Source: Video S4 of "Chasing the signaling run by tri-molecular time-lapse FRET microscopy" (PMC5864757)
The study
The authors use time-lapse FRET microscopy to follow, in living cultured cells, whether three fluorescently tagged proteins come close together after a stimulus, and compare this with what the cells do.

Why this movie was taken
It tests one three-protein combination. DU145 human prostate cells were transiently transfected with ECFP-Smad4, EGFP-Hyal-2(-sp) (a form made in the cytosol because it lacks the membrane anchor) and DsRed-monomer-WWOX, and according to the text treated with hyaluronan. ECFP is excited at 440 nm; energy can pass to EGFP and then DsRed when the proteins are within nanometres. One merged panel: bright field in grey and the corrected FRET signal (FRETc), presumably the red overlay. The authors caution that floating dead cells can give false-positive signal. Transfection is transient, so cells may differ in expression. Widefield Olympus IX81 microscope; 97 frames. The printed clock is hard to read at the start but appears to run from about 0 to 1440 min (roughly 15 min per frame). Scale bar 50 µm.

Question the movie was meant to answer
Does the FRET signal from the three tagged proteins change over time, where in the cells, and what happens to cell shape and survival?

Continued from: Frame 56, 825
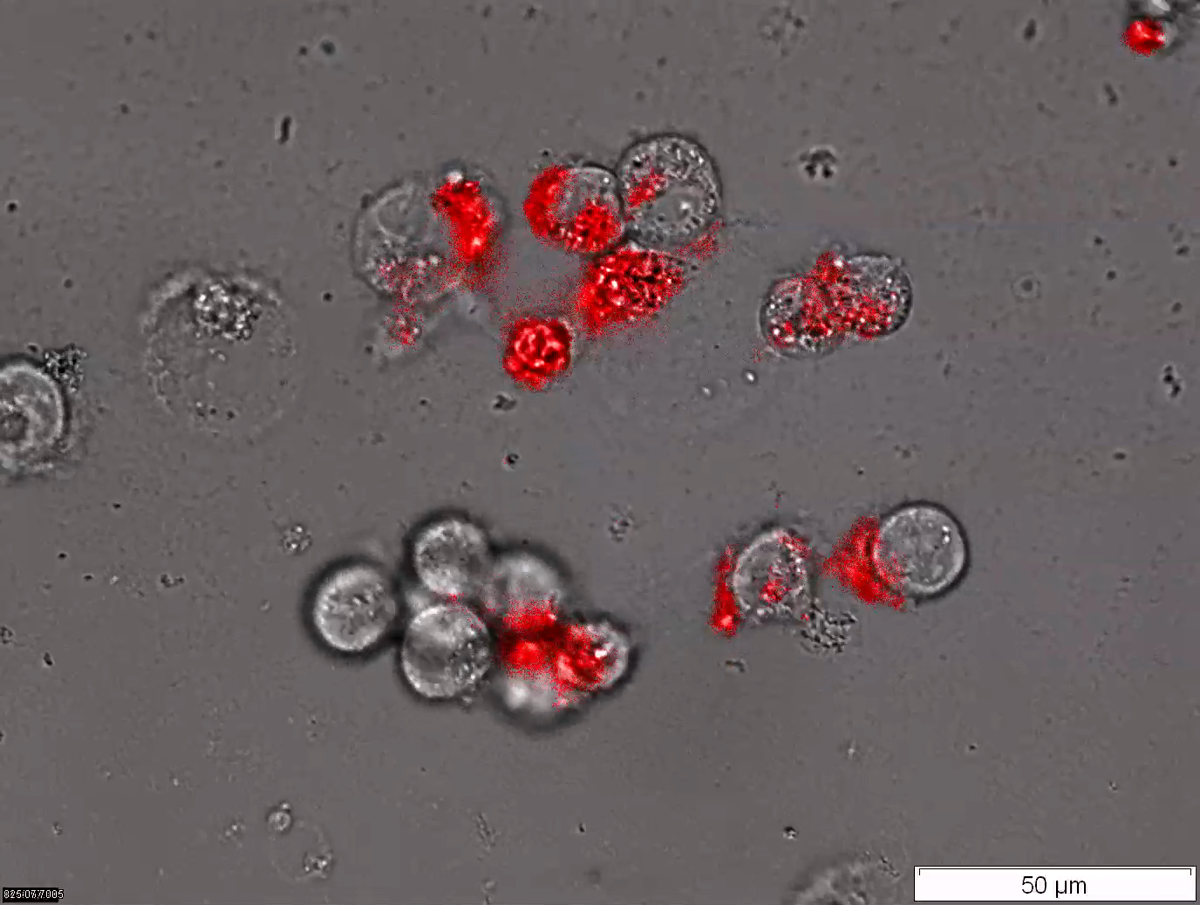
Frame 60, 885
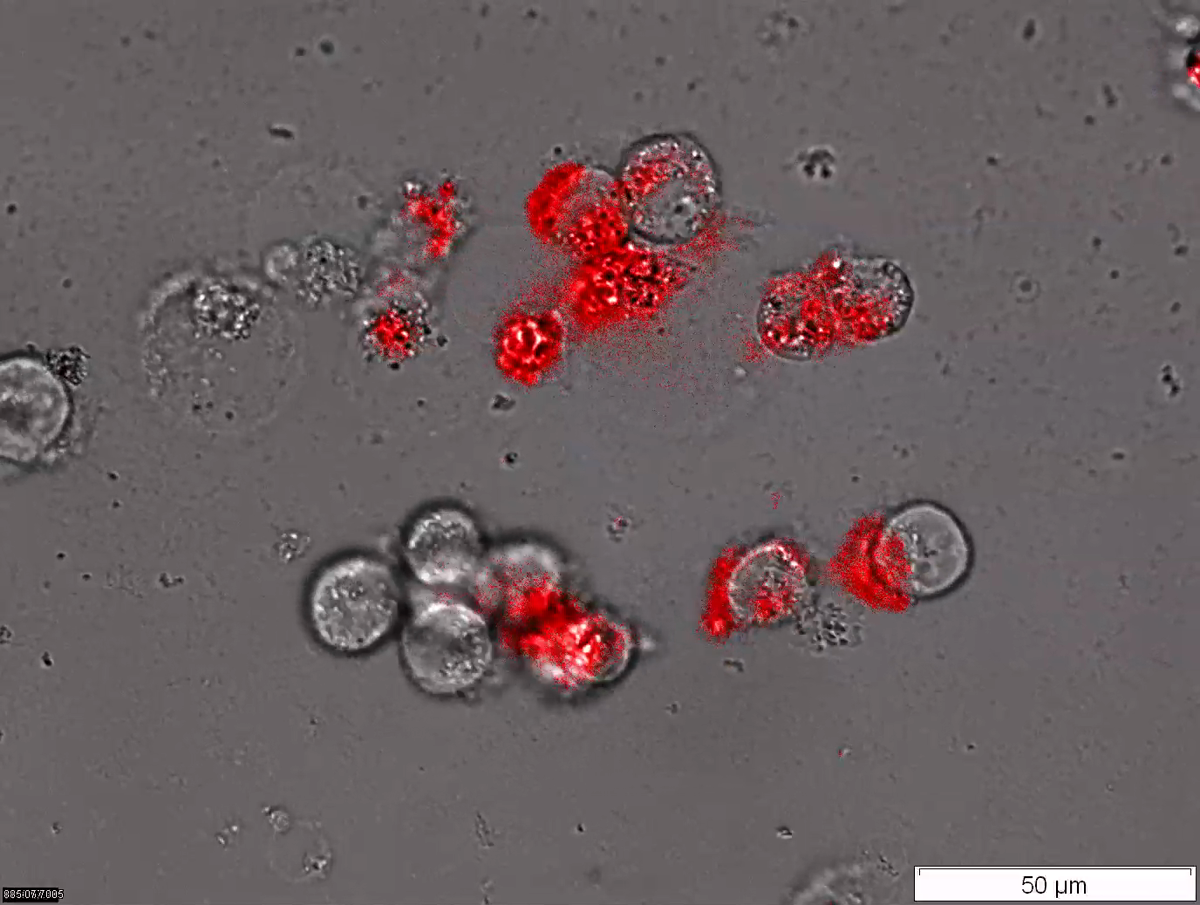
A further death completes in the isolated pair: the swollen, mostly negative body keeps its outline at clock 840 but collapses by 855, leaving a dark granule clump, a small clear bubble and perhaps a very faint outline. This supports the membrane failure suspected earlier. Its FRETc-positive neighbour shrinks into ragged granules over the same period, so it is probably dying too. The pale remnant below condenses at 840 into a compact positive clump. Smad4, cytosolic Hyal-2 and WWOX may therefore persist in aggregates inside dead material, where FRETc no longer reports living signalling.

Around the upper cluster, FRETc haze spreads over the burst middle cell's thin film. Leaked or residual protein is possible, but specks on loose debris also turn positive, so scattered light or display sensitivity probably contributes. The right-hand pair's flank patches broaden while their round bodies remain intact. The four negative cells stay rounded without lysis; FRETc in the shifting, blurred chain beside them remains unreliable.

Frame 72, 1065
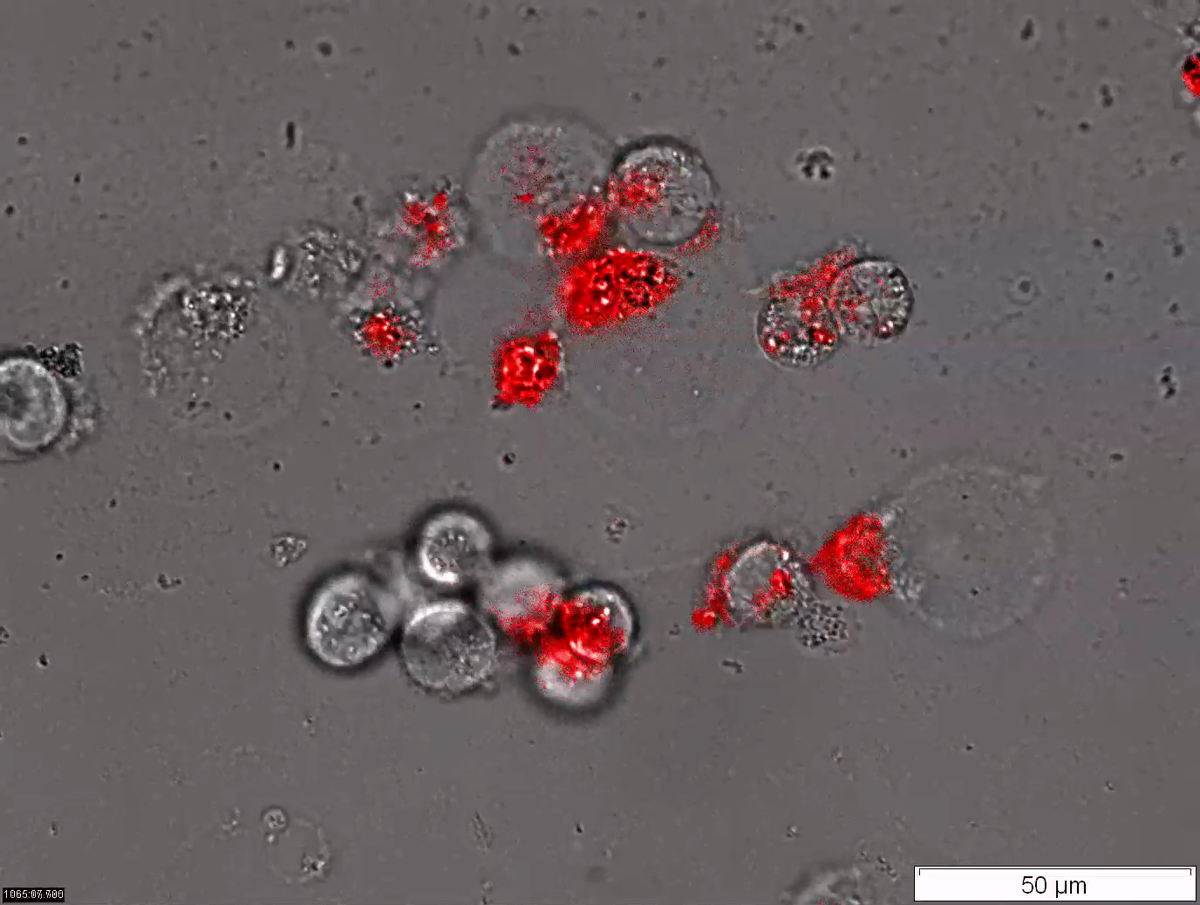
Two more cells now show single-bubble swelling, nearly in step: the outer cell of the former sheet, which carries the crescent of FRETc, and the right-hand upper cell. Both stay compact until about clock 975, then each balloons by 1005 and keeps enlarging and fading to a thin, pale disc by 1065. One smooth bubble that does not retract in this time suggests a failed cortex and water entry; it is not apoptotic shrinkage. Dense FRETc stays mainly in the collapsed body at each balloon's base, so Smad4, cytosolic Hyal-2 and WWOX remain close in dense or aggregated material. The right-hand cell's flank patch is therefore probably its own condensed cytoplasm. Both cells were FRETc-positive beforehand, but causation remains unproven.

FRETc haze around the middle cell's film vanishes between 1035 and 1065 while signal also weakens by about 40% in the right-hand lower cell and the two granular cells. Such a shared drop favours measurement sensitivity over leaked protein. Those granular cells round up into distinct bodies. The four negative cells survive without obvious lysis.

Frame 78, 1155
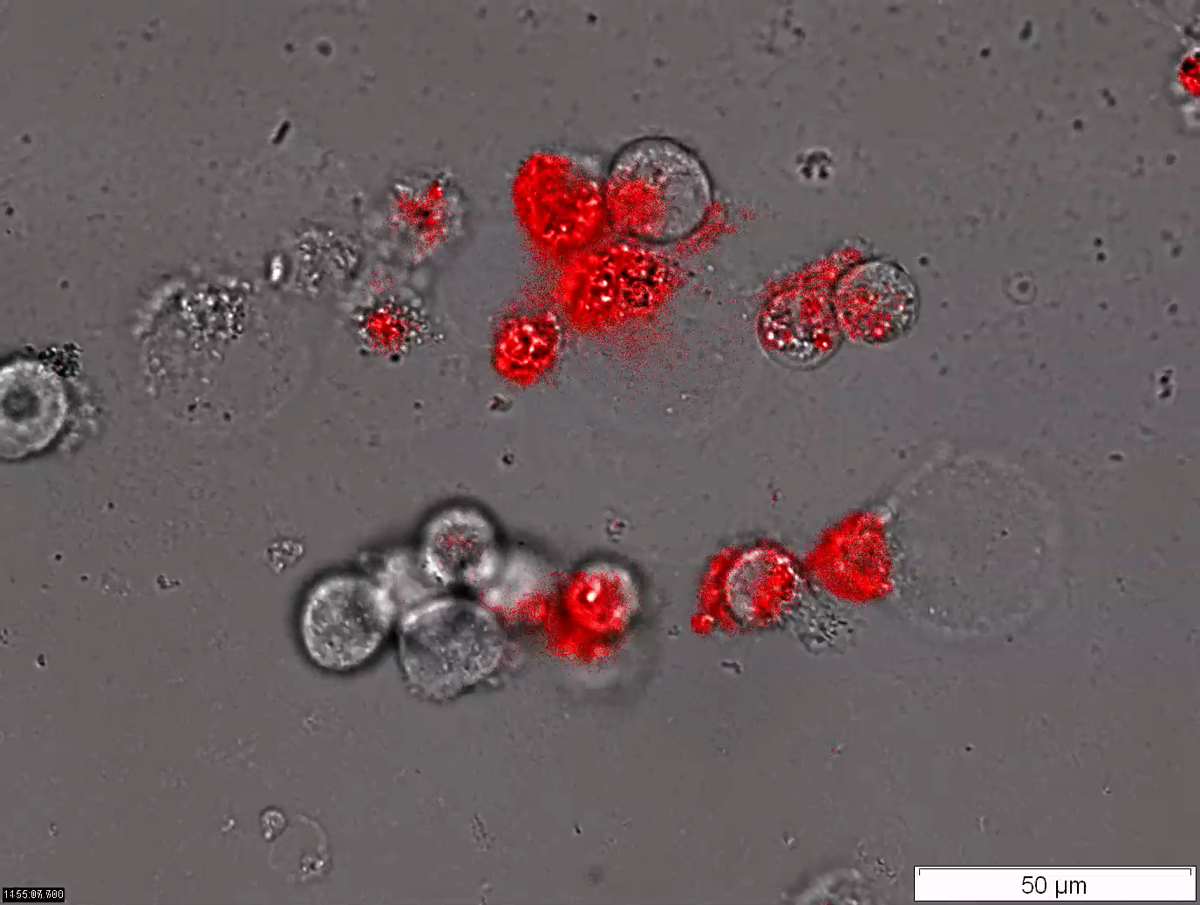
The outer sheet cell's balloon fails to keep its volume: it remains wide until about clock 1080, shrinks by 1095, and by 1125 has drawn into a compact, granular body filled with FRETc. Smad4, cytosolic Hyal-2 and WWOX could be concentrated as the membrane ruptures and collapses onto the remnant; signal also recovers in other cells over the same 45 minutes, so brighter FRETc need not mean new complexes. Water expulsion by a surviving cell could look similar, but no re-spreading or other recovery is visible, so this cell's death is likely but not certain. The right-hand upper cell's balloon, in contrast, stays wide and faint, with its FRETc-positive base intact.

FRETc also spreads over the right-hand lower cell's rounded body and the two granular cells. Haze returns around the middle cell's film from 1095, so measurement sensitivity probably contributes. One of the four negative cells shows faint specks, too weak to establish complexes; all four remain rounded without obvious lysis. Signal in the refocusing chain stays unreliable.

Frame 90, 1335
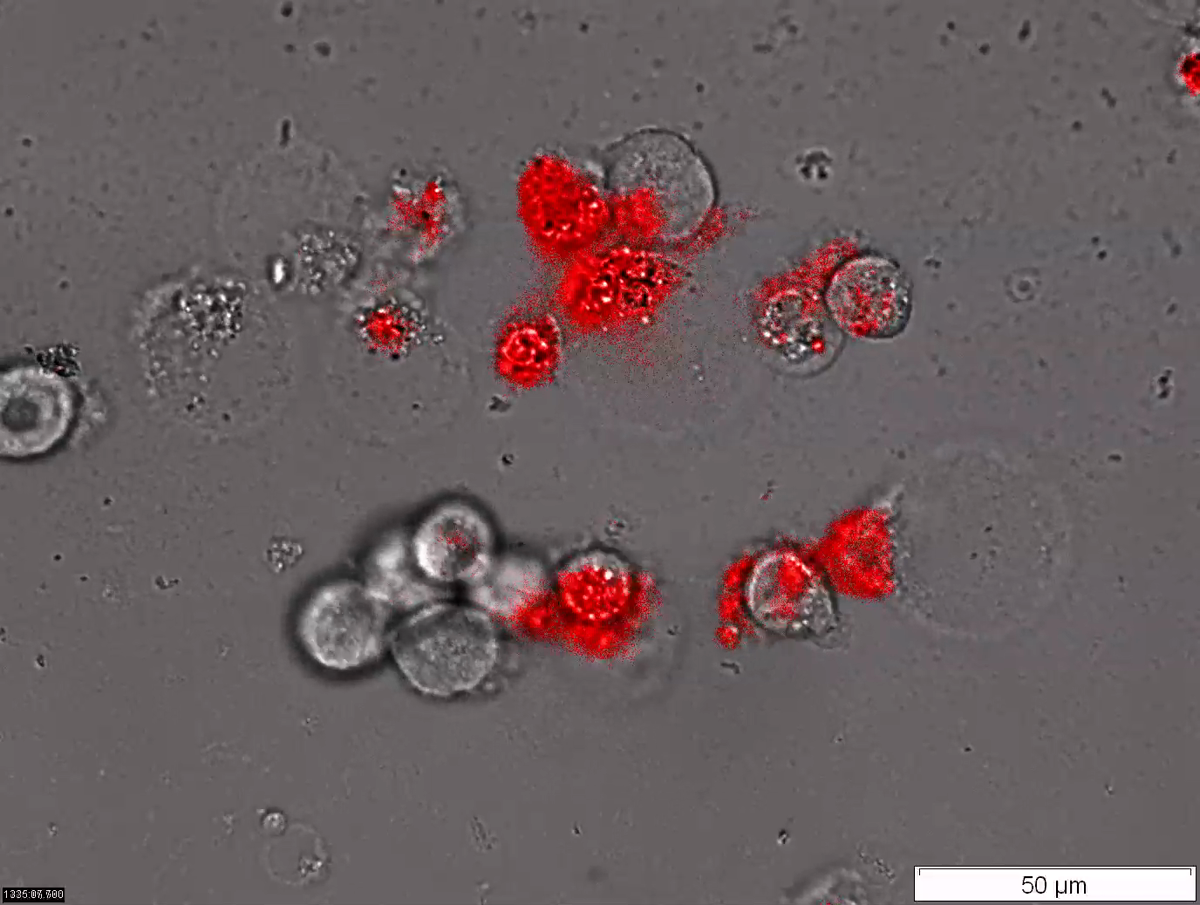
Another upper-cluster cell, the second cell of the former sheet, probably begins to swell. It keeps a sharp, round outline until about clock 1215; by 1245 it is taller and clearer, and it stays that way. Its edge remains continuous, so failing volume control is likelier than rupture. Its FRETc draws into a dense patch at the base, so Smad4, cytosolic Hyal-2 and WWOX again stay with condensed cytoplasm rather than filling the cleared part. The compact, FRETc-filled outer cell beside it does not recover.

Early swelling also seems likely in one of the two granular cells: its granules gather off-centre, leaving a clear crescent, while FRETc thins to bright spots. The right-hand lower cell becomes less regular, with a clear margin on the bleb-cap side; its flank FRETc persists.

The chain's positive cell sharpens by 1305 yet remains FRETc-filled, so its signal now looks more credible than I allowed, although focus still affects its strength. The right-hand upper cell's balloon neither collapses nor recovers. The four mostly negative cells remain without obvious lysis, and specks persist in one.

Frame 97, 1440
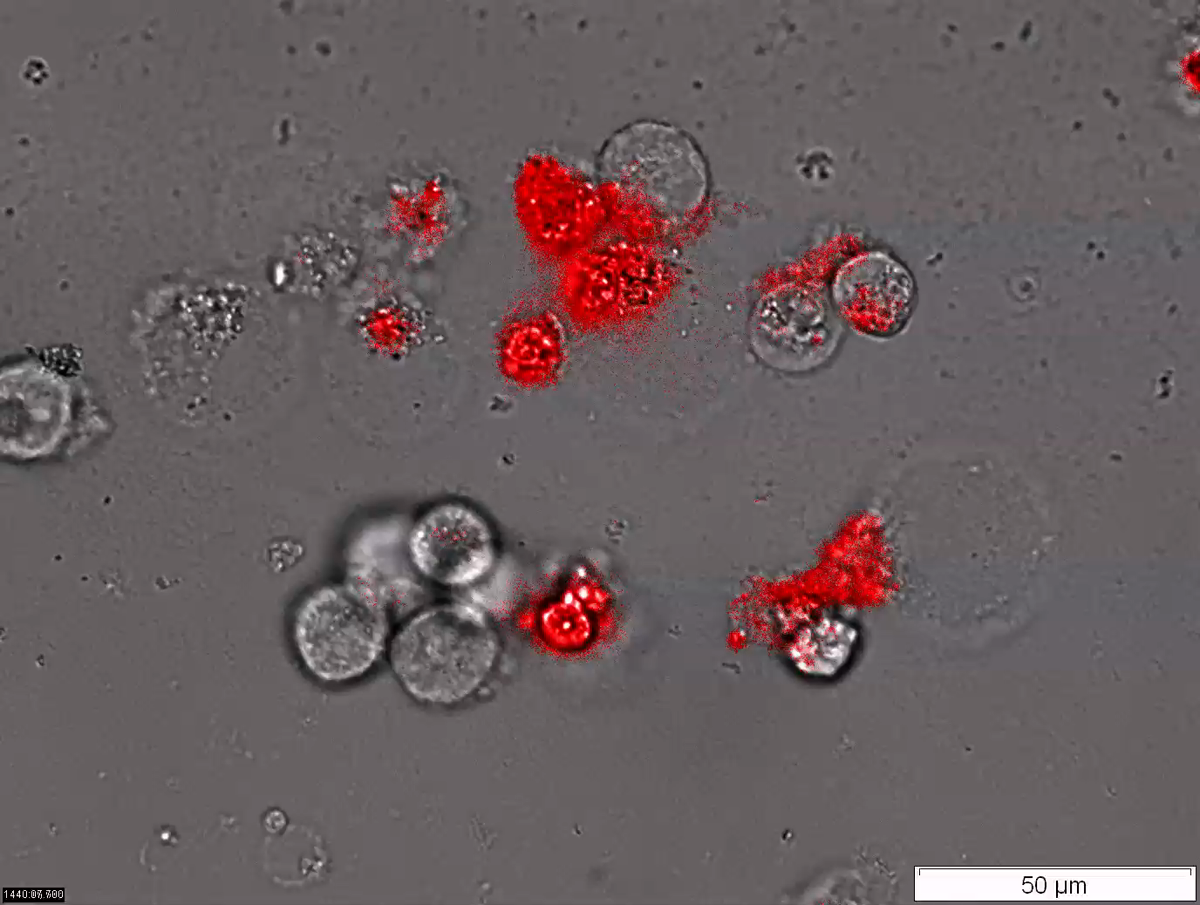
Two cells now die in a different way, shrinking and breaking into lobes rather than ballooning. The chain's FRETc-positive cell is still round at clock 1350, but by 1365 it has abruptly contracted and blebbed, and by 1440 it is a tight group of refractile lobes. The right-hand lower cell stays round until 1380, is lobed by 1410 and condenses into a small, bright body. Both resemble apoptosis, although no caspase or DNA marker confirms it. The lower cell had carried its bleb cap for some 19 hours, so such a cap does not mean prompt death.

FRETc fills the chain cell's lobes but is sparse in the lower cell's remnant, so strong proximity of Smad4, cytosolic Hyal-2 and WWOX does not dictate the death route. The swelling granular cell gains a wider clear margin and loses most of its spots, supporting early membrane failure.

The four mostly negative cells still show no obvious lysis. Death is thus commoner among positive cells here, but expression load or transfection stress could explain that, and clear nuclear entry was never resolved.

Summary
Hyal-2 normally binds hyaluronan at the cell surface; in other work it joins WWOX and Smad4 and moves to the nucleus, and excess signalling can kill (PMC5386674). Here Hyal-2 lacks its membrane anchor. FRETc was absent at clock 0 but marked a subset of cells by 15, so the three proteins can probably meet in the cytosol; the blank start is probably a display or measurement artefact. FRETc then fluctuated, partly with focus and field-wide sensitivity, and gathered into dense cytoplasmic patches (450). Cells were rounded from the start; some blebbed for hours. From 465 a positive cell swelled into one smooth bubble while its body collapsed. Similar swelling followed in the right-hand upper cell and the outer cell of the former sheet (1005–1065), while FRETc stayed mainly in condensed remnants. The sheet cell's balloon then shrank into a positive compact body by 1125. After 1350 two cells shrank and lobed, resembling apoptosis. Four mostly negative rounded cells lasted to 1440 without obvious lysis.

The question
The movie answers partly. FRETc does change: it is absent at 0, patchy at 150 and 450, and stronger in several clusters by 825 and 1440. It is mainly in granular cytoplasm and later in condensed remnants; nuclear entry is never resolved. Rising signal cannot be equated with new complexes: at 75 most positive area vanishes from several cells at once, and shrinkage, focus and shared drift also change it, while dead material stays positive. Survival worsens: positive cells balloon or fragment (540, 1065, 1440), while the four mostly negative cells persist. However, an isolated negative cell also appears to die, abruptly between 645 and 660. The companion recording, with p53 in place of Hyal-2, has blebbing positive cells without such balloons over about 18 hours, but it has few cells and equally unstable signal. With early rounding and no matched control, causation remains open.

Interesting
1. FRETc stays mainly in collapsed cytoplasm and does not fill the bubbles (540, 1065). The proteins may be aggregated or bound to structures, since soluble complexes should spread. I am moderately sure of the exclusion, less of the cause; dilution below detection could mimic it. Donor and acceptor images, photobleaching recovery and detergent extraction would test it.

2. Cells die by two forms, single-bubble swelling and lobed shrinkage (1365–1440). Bubbling death 5–16 hours after hyaluronan is reported for this protein set (PMC5386674), which the first balloon at 480 fits; the lobed deaths do not. They may use different pathways or differ in ATP or membrane state. The shapes are clear, the pathways are guesses. Propidium iodide, a caspase reporter, DNA dye and caspase inhibition would separate them.

3. The right-hand lower cell carries a bleb cap from about 270, yet condenses only after 1380. Cells may contain damaged cytoplasm and survive for hours. I am fairly sure of the delay, unsure of any protection. Membrane, actin and calcium reporters, with inhibition of membrane repair, would test this.

